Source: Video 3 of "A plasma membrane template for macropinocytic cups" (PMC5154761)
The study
The authors use lattice light sheet and other microscopy to study how growing Dictyostelium amoebae organise actin during macropinocytosis, the uptake of fluid into large vesicles through cup-shaped extensions of the plasma membrane (circular ruffles). In these cells they distinguish three types of large F-actin structure: macropinocytic cups (concave), pseudopods (convex) and basal waves.

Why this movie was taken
It is part of the basic 3D description of the life histories of these structures. A vegetative cell of the axenic strain Ax2, with no treatment stated, expresses the F-actin reporter LimEΔcoil (greyscale, brighter where there is more F-actin). One cell is shown as deconvolved maximum intensity projections along three perpendicular axes, labelled in the first frame: front (upper left), top (lower left) and side (lower right, label rotated). Which edge of the front and side views faces the substratum is not labelled. The printed clock is min:sec and runs from 00:00 to 04:59 in the frames supplied. No scale bar is visible.

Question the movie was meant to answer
Where on the cell do large F-actin structures arise, and how do they change over time?

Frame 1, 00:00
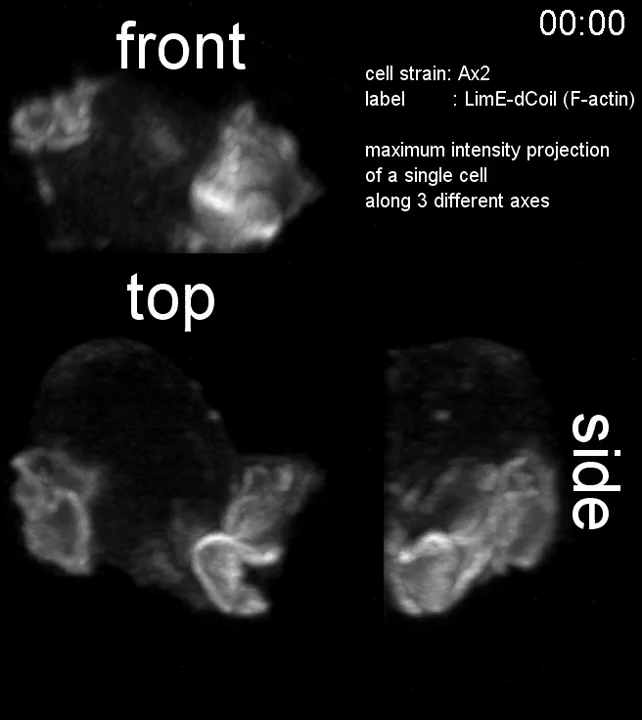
A growing Dictyostelium amoeba is feeding by drinking: in liquid medium it raises actin-driven walls of plasma membrane into a cup, closes the rim, and takes in the fluid as a macropinosome. From other work, a patch of active Ras and PIP3 marks the cup interior, while SCAR/WAVE and Arp2/3 drive actin polymerisation at its rim. Ax2 lacks the Ras-inactivating protein NF1, which lets it make unusually large cups. The same actin machinery also builds convex pseudopods and basal waves, so the movie asks where each structure arises and what becomes of it. LimEΔcoil reports where F-actin is dense, not Ras activity or the membrane itself.

At the start the cell already has several large structures, concentrated in two groups on opposite flanks of one half. In the top view, one group includes a strong curved wall around a hollow that opens outward, probably a macropinocytic cup, with folded ruffles beside it. The opposite group has a thinner wall around a dim interior, also cup-like, although a projection cannot show whether it is open or sealed. The rounded remainder carries only a thin, weak cortex, so actin assembly is strongly localised. A faint patch between the groups cannot yet be classified.

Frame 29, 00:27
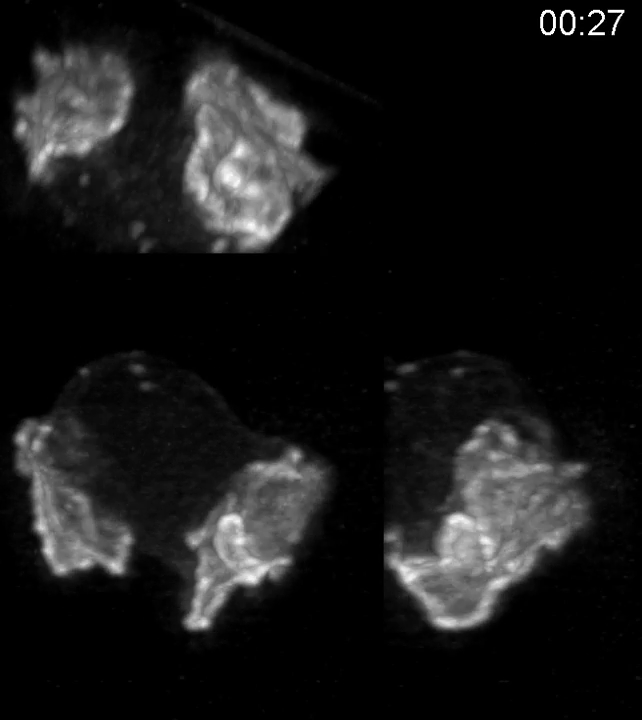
The cell keeps its actin assembly on the same two flanks and remodels both within half a minute, probably by polymerisation at the ruffle margins. On the flank with the strong curved wall, that wall tightens from a wide hook into a small, dense pocket, while one lip grows forward from about 00:13. This lip looks like a narrow spike from the top, but the side view shows a broad, bright-edged sheet, so it is a ruffle rather than a filopodium. The adjacent ruffle spreads too, and from the front the whole complex now resembles a large rimmed basin with the pocket inside. The pocket may be a closing macropinosome or a collapsing cup; F-actin alone cannot show sealing.

The opposite structure enlarges and, from the top, now has two projecting lips with a notch between them, favouring an open cup. The faint patch between the groups has largely faded without becoming a large structure, while the rounded rear cortex stays weak apart from small puncta.

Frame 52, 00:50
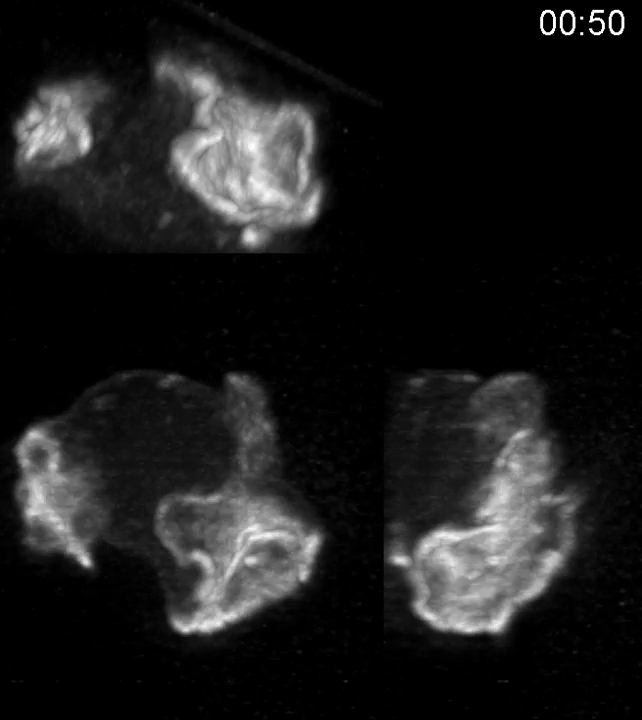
The cell is shifting its actin assembly to one flank, where a larger cup-like structure forms as the opposite one contracts. On the stronger flank, the forward lip widens into a broad sheet while new curved walls rise beside it. By 00:50 these walls form a nearly continuous rim, seen from the front, around a basin divided by an internal fold, probably a cup still enlarging through polymerisation at its edge.

The dense pocket beside it shrinks steadily to a small knob and is no longer distinct by about 00:46. That favours collapse, though a sealed macropinosome losing its actin coat remains possible. Meanwhile the adjoining ruffle advances rearward along the flank as a rounded, thin-edged lobe, then dims from about 00:46, so assembly there is probably already giving way to disassembly.

The opposite structure loses its notch, then its broad walls, and contracts into a folded remnant. A small actin ring emerges at its rear end; it could be a coated vesicle or a small cup seen end-on.

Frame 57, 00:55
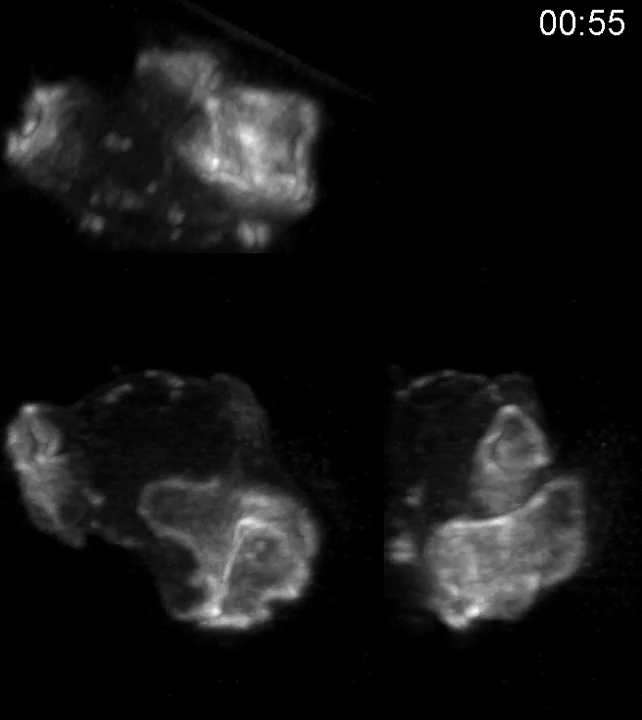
The cell is now building and dismantling actin structures side by side, each on its own course. The rearward ruffle lobe on the stronger flank fades almost to cortical level, confirming that disassembly has overtaken assembly there. The large cup-like complex stays, but its inward-facing lip loses its sharp rim and the compartment beyond the internal fold rounds up. That could be a cup narrowing, though no closure can be seen.

On the opposite flank, the small ring widens as the forward part of the remnant fades. From the side it becomes an angular rim around a hollow, which favours a small, newly growing cup over a coated vesicle.

Actin puncta become more obvious on the otherwise weak cortex from about 00:52, mostly toward the flat face on which the cell probably rests, and the brightest resolves into two. They are probably short-lived cortical foci, perhaps endocytic or adhesive; LimEΔcoil cannot distinguish these. They do not form a connected front, so this is not a basal wave.

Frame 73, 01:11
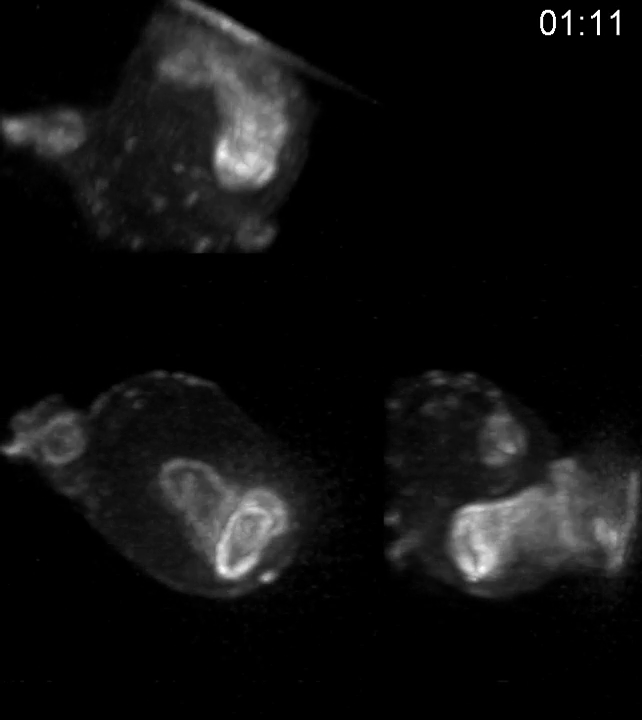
The cell is consolidating its large ruffle complex into a narrower, deeper cup. The jagged outer walls fade from about 01:03, and seen from the top an elongated, closed outline sharpens, joined to a second loop. A smooth, weak cortex now runs outside it. The earlier "internal fold" therefore looks more like one wall of this cup. In the side view the actin forms a long column, rounded and dense at the end nearer the puncta and flaring at the other, so the top-view ring is probably a deep cup seen end-on rather than a sealed vesicle. Its mouth may lie beyond the edge of the imaged volume, so closure cannot be judged.

On the opposite flank, the small cup rounds into a ring, then dims by 01:11 with a pointed actin tuft on its outer side. This suggests a closing macropinosome with a residual rim, though sealing is unproven. The puncta remain scattered, without forming a wave.

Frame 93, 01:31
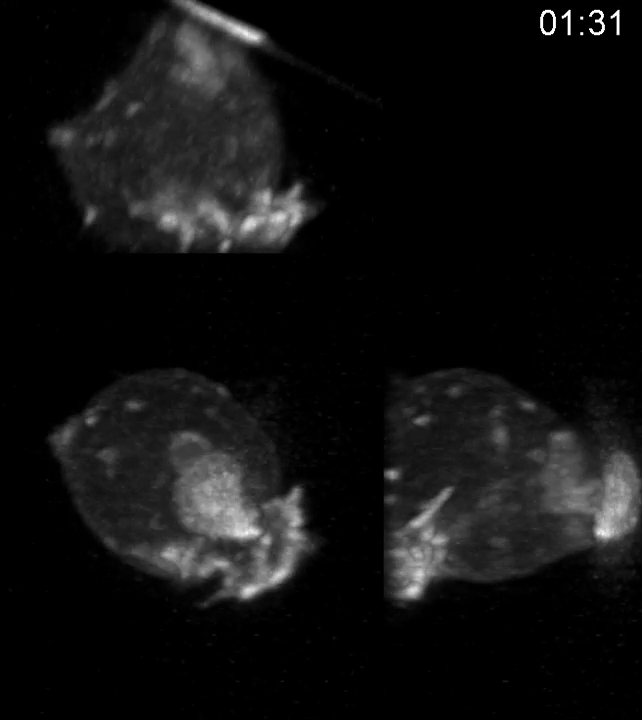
The cell strips the actin from its deep cup and starts a fresh burst of ruffling at its base, beside the cup's closed end. From 01:18 to about 01:28 the column dims almost to cytoplasmic level while its outline stays broad, so its coat disassembles roughly in place rather than the cup shrinking. That favours a macropinosome that has sealed and is shedding its actin, as known from other work, but a cup losing its actin while still open would look similar. Actin persists at the opposite, upper end, where the imaged volume cuts it off, so the mouth remains unseen; the intense straight line along the cut is an edge effect rather than a structure.

Meanwhile a small patch among the basal puncta grows from about 01:14 into jagged, folded sheets, spreading along the probable substratum by 01:31. This is a new actin site rather than a branch of the deep cup, and its brightness argues against bleaching as the cause of the cup's fading. The sheets do not yet form a clear cup.

On the opposite flank, the small ring condenses into a bright knot, then retracts and fades; with no vesicle outline left behind, collapse now seems at least as likely as the closure suggested earlier.

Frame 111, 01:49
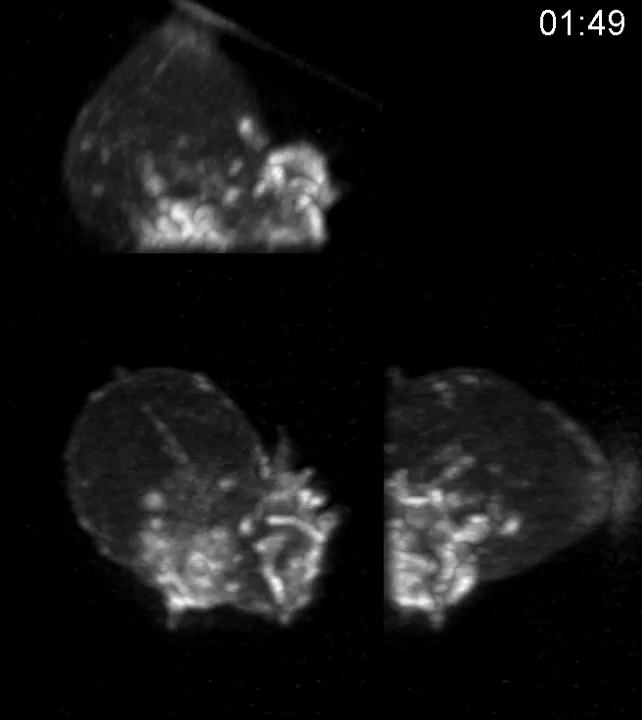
The cell is turning its fresh basal ruffling into at least two cup-like structures, while actin at its top keeps disassembling. By about 01:40 one cluster of jagged sheets has closed into a bright rim around a hollow, and the neighbouring cluster curls into smaller loops. The first then expands into an arched complex with angular inner walls, so polymerisation is probably raising several lips at once rather than closing one simple cup. Both clusters rest on the probable substratum and spread along it while their walls rise up the flank, so new cups here probably start at the base; where they open is uncertain.

A larger actin focus nearby brightens from about 01:40, then mostly fades by 01:49; its identity is unclear.

At the top of the cell, the broad patch dims almost to background while the ruffles brighten. It is probably a second actin-lined compartment losing its coat. The upper limit of the imaged volume slices through it, and the straight bright plate marks that cut rather than a contact, so its mouth and any sealing stay unseen.

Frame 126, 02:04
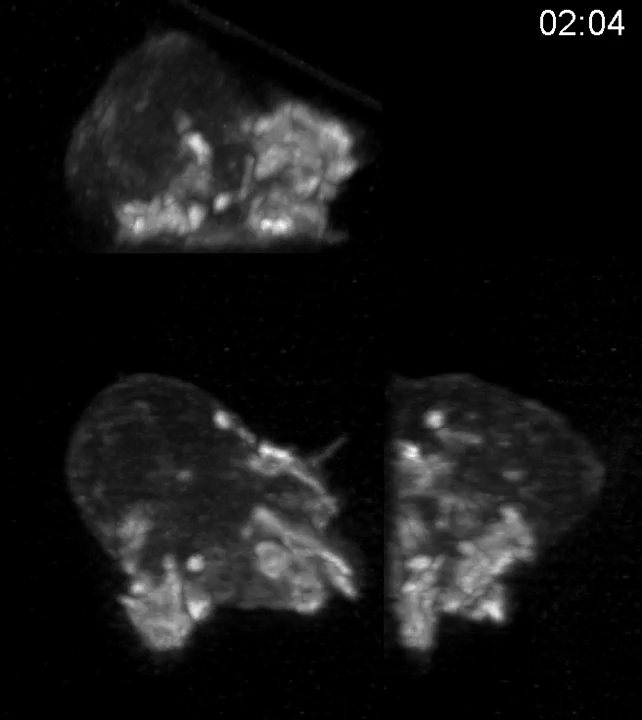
The cell is building new walls as older ones fold inward, and its top sinks back below the upper limit of the imaged volume. On the stronger flank, the angular inner walls draw together from about 01:57 into a compact, bright ring by 02:01, which dims by 02:04 but leaves a rounded outline. A small macropinosome may be pinching off, though a collapsing fold could look similar.

The outer wall beside it meanwhile extends into a long lip. A spiky tuft behind it becomes a second, roughly parallel lip with a thin projection, leaving an outward-facing gap that could become a new cup. The neighbouring ruffle cluster pushes out as a folded lobe that lies low along the probable substratum in the side view, so a pseudopod or spreading ruffle is as possible as a cup.

The apex becomes smooth and rounded, with only thin cortex, so the actin that stood there has gone rather than merely moved out of view. Fresh puncta on the quieter part of the cell appear and vanish within seconds, without joining into a wave.

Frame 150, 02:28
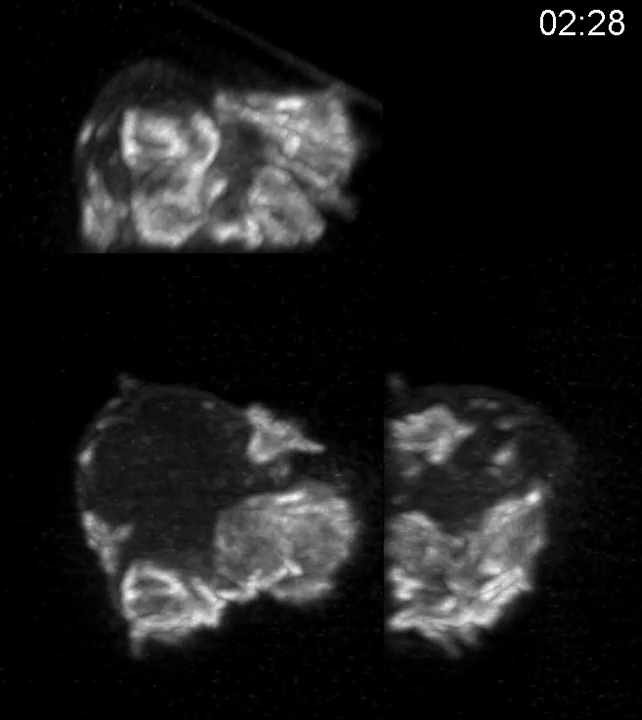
The cell has switched into its strongest burst of cup building so far, with new cups widening on both flanks at once. On the stronger flank, the long lip curls round from about 02:12 and becomes a large oval by 02:20, well above the base. The compact ring leaves no lasting isolated vesicle, which weakens my macropinosome suggestion.

The second lip shrinks to a jagged tuft in the top view and its thin projection disappears, so the gap I proposed as a new cup did not develop. Seen from the front, however, the tuft is a small ring near the probable substratum by 02:16, and it widens into a rimmed compartment below the large oval by 02:28. It is therefore probably a separate small cup rather than a dying remnant.

On the opposite flank, a small tuft opens into a ring by 02:16, then enlarges into a double-looped complex beside the older folds, favouring cups over a pseudopod. Polymerisation probably spreads outward at their rims.

The cytoplasm darkens, perhaps because abundant F-actin draws in free reporter, though display scaling could contribute. Short patches along the quieter cortex remain separate, not a wave.

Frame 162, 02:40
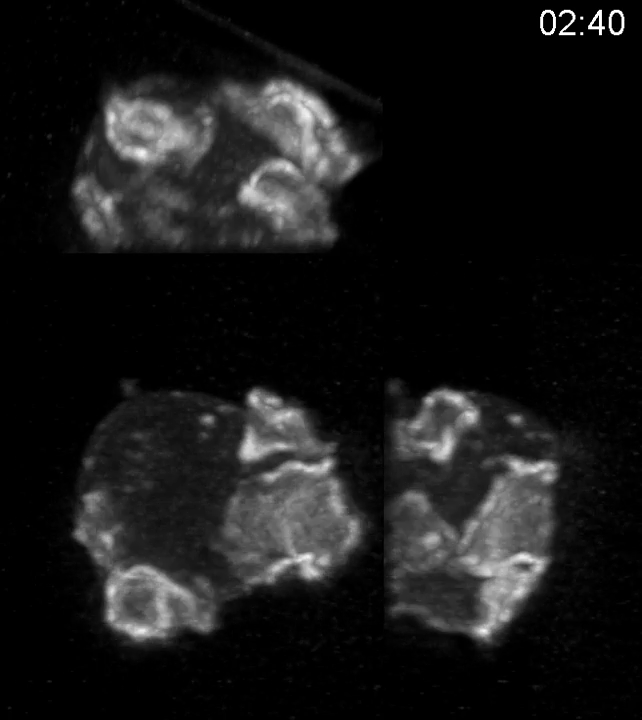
The cell is sorting its burst of cups: some gain sharper walls while one compartment loses its actin within about ten seconds. On the stronger flank, the large oval gains straight, bright walls from about 02:36, so assembly probably persists at its margins. From the side, a wedge of dim cytoplasm separates it from a smaller compartment lower down, which belongs to folds on the opposite flank; the two are therefore independent structures rather than halves of one cup.

The tuft-derived cup opens further from about 02:34, gaining a hooked wall around a hollow, with a narrow cleft still separating it from the oval.

On the opposite flank, one compartment contracts to a small ring by 02:34, then fades almost to cytoplasmic level by 02:40; sealing with coat loss and collapse both fit. Its partner rounds into a thick ring from the top, but the side view shows a long, dense slab, so closure is unproven.

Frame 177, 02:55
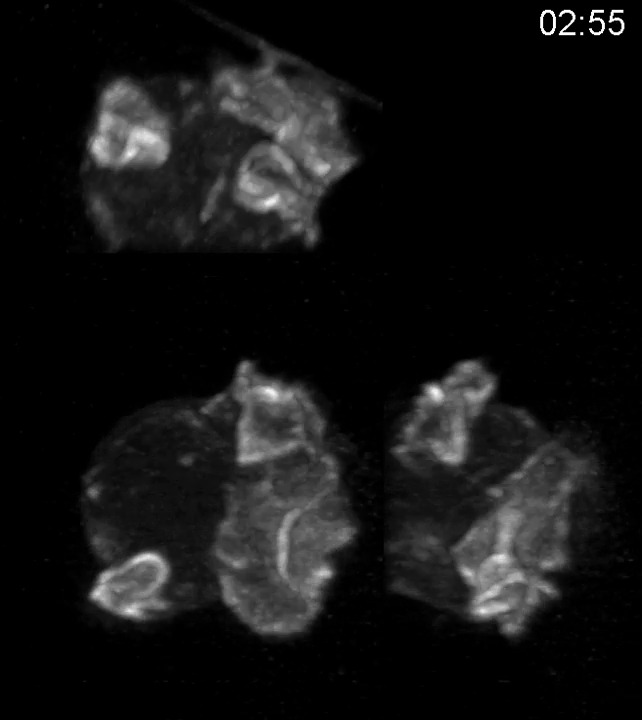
The cell extends its largest ruffle complex into a broad sheet over its upper side, away from the probable substratum. The complex's lower wall in the top view pushes out from about 02:47 as a rounded, bright-edged lobe, so polymerisation probably drives its margin. That edge has dimmed by 02:55, suggesting assembly is slowing, while a curved internal ridge stays sharp. From about 02:53 a thin extension of the sheet rises to the upper limit of the imaged volume, so part of its rim may lie out of view. The sheet grows from actin that was already there, without a new site at the base, so it is an expansion of an existing ruffle or cup.

The tuft-derived cup closes its outline and meets its neighbour, eliminating the cleft, while its outer lip keeps growing. Sealing is unproven. On the opposite flank, the thick ring flattens into a narrow oval with a pointed end, and the older folds fade.

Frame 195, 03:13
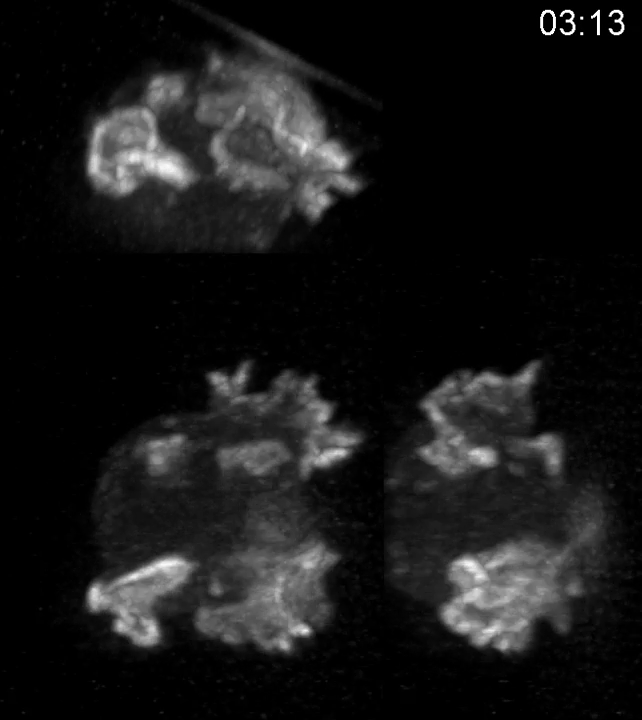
The cell breaks its largest sheet into more localised ruffles and starts a small new actin site elsewhere. From about 03:01 the sheet's middle dims and it loses its link with the tuft-derived cup, while its far end puckers into a jagged margin. The internal ridge outlasts much of the surrounding actin, then blurs by 03:13, so assembly and disassembly are probably controlled locally.

The tuft-derived cup stays compact until about 03:04, then spreads: its inner wall becomes a short bar, its outer lip breaks into spikes, and a wider dim hollow separates them. Loss of the smooth rim argues against closure, although sealing cannot be judged.

On the opposite flank, the narrow oval flattens into a dense bar and sends out a folded lobe from about 03:07. From the front, it borders a widening rimmed hollow, favouring cup remodelling over closure.

Puncta on the quiet cortex, appearing by 02:58, merge into a growing patch, perhaps a nascent ruffle. It lies high on the cell's upper surface, away from the probable substratum, so it is not a basal wave. The base itself carries almost no dense actin now.

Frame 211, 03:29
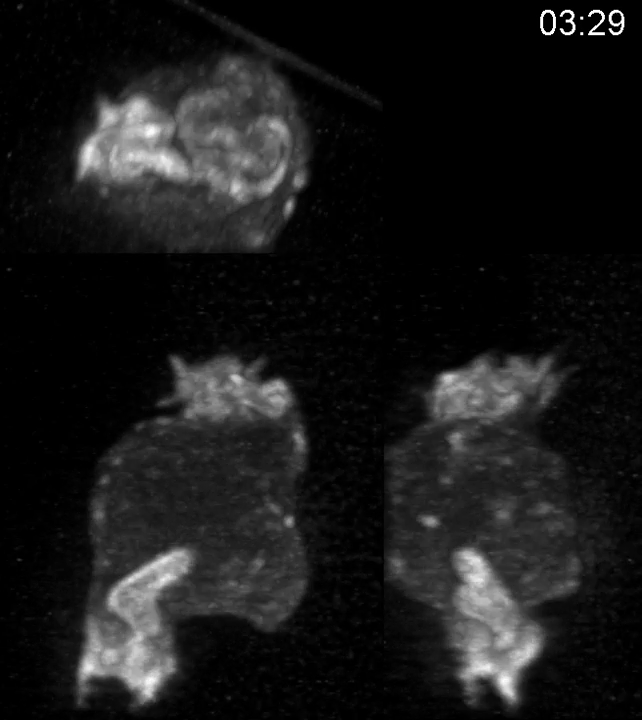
The cell is concentrating its actin into two outward-growing structures while it dismantles the broad sheet almost completely. From 03:16 the sheet dims, a bright corner briefly outlasting the rest, and by 03:24 it is a smooth lobe near cytoplasmic level with faint internal arcs. Its coat has disassembled faster than the lobe has retracted; the arcs could be remnants or an internalised compartment.

On the opposite flank, the dense bar persists while the folded lobe lengthens steadily and forks at its tip by 03:29, in both top and side views. That favours an open cup seen in profile, with the bar as its inner wall or base, over a pseudopod.

The tuft-derived cup loses its inner bar and its side projection by about 03:26, but its outer lip condenses, then regrows as a spiky crown. From the front this has a rounded outline with a curved inner wall, so it is probably re-forming as a cup.

The patch I called a nascent ruffle fades by 03:21, leaving only separate cortical puncta.

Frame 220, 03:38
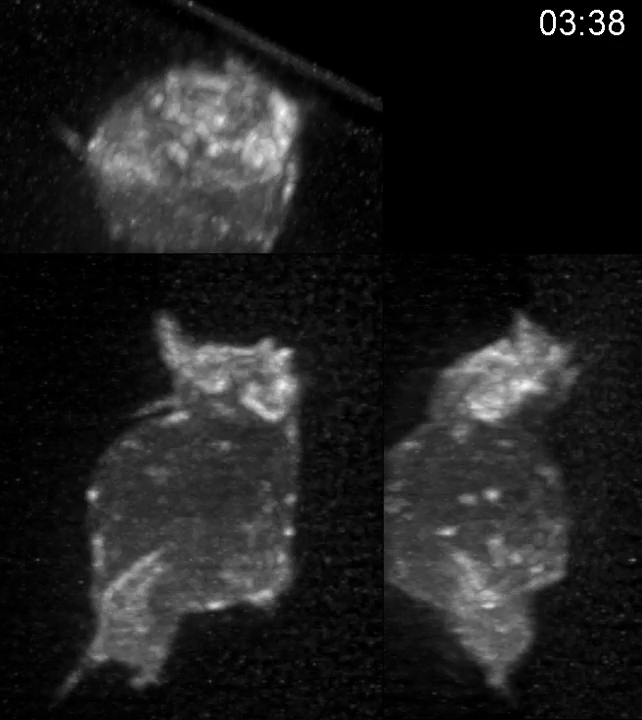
The cell shifts its strongest actin assembly from the forked lobe to the tuft-derived structure. On the opposite flank, the dense bar resolves by about 03:33 into two close walls, suggesting a flattened pocket rather than a solid base, then dims rapidly from about 03:35 while the lobe largely keeps its shape. Its coat is therefore disassembling in place, with closure unproven. One prong narrows into a long, thin process, either a filopodium or a strand left as the lobe pulls back.

The spiky crown meanwhile broadens into a basket with raised corners and, by 03:37, sharp U-shaped inner walls, supporting a re-forming cup, possibly with two compartments. One corner grows into a finger from about 03:35, so extension is uneven around the rim.

The old sheet's lobe flattens back toward the cell body, with separate actin patches along its edge. Cytoplasm and empty background brighten together as the bar fades, so display scaling now seems a better explanation for the earlier cytoplasmic darkening than reporter depletion.

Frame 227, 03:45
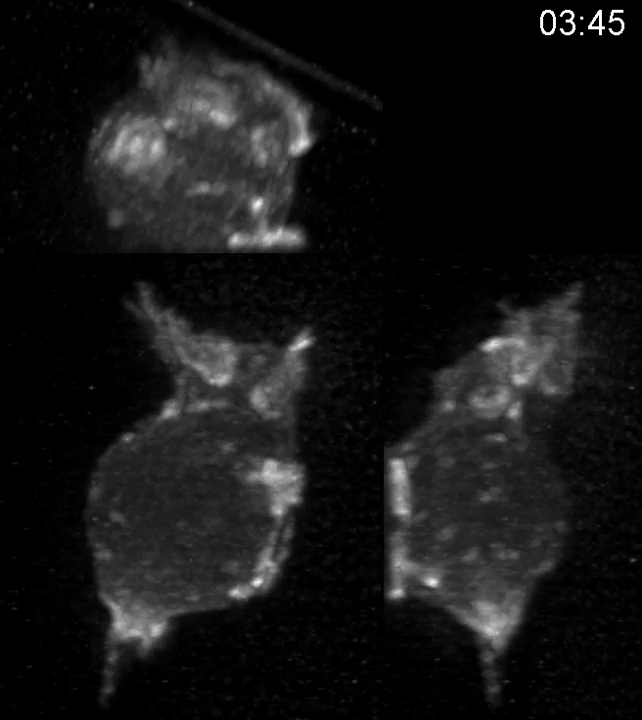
The cell ignites a new actin site on its base, against the probable substratum, while its forked lobe retracts. Two foci appear there by 03:40 and within five seconds grow into a bright, ragged patch and a narrow band along the flank. From the front and side they form a thin, flat layer that extends outward beyond the cell's steep side, as expected for actin spreading on the basal membrane. It is not a branch of an existing cup. It may be a basal patch or the start of a basal wave, although five seconds is too short to show a travelling front; a low-lying pseudopod or ruffle remains possible.

The tuft-derived basket opens: two corners lengthen into diverging prongs, one splitting at its tip, as the rim between them dims. One U-shaped inner wall becomes a small ring with a dim centre, possibly a forming macropinosome, though sealing is unproven. Some of the dimming probably reflects display scaling, since cytoplasm darkens too.

On the opposite flank, the inner walls disappear and the lobe shortens into a dense stub. The thin process persists as the lobe shortens, favouring a retraction strand over a filopodium.

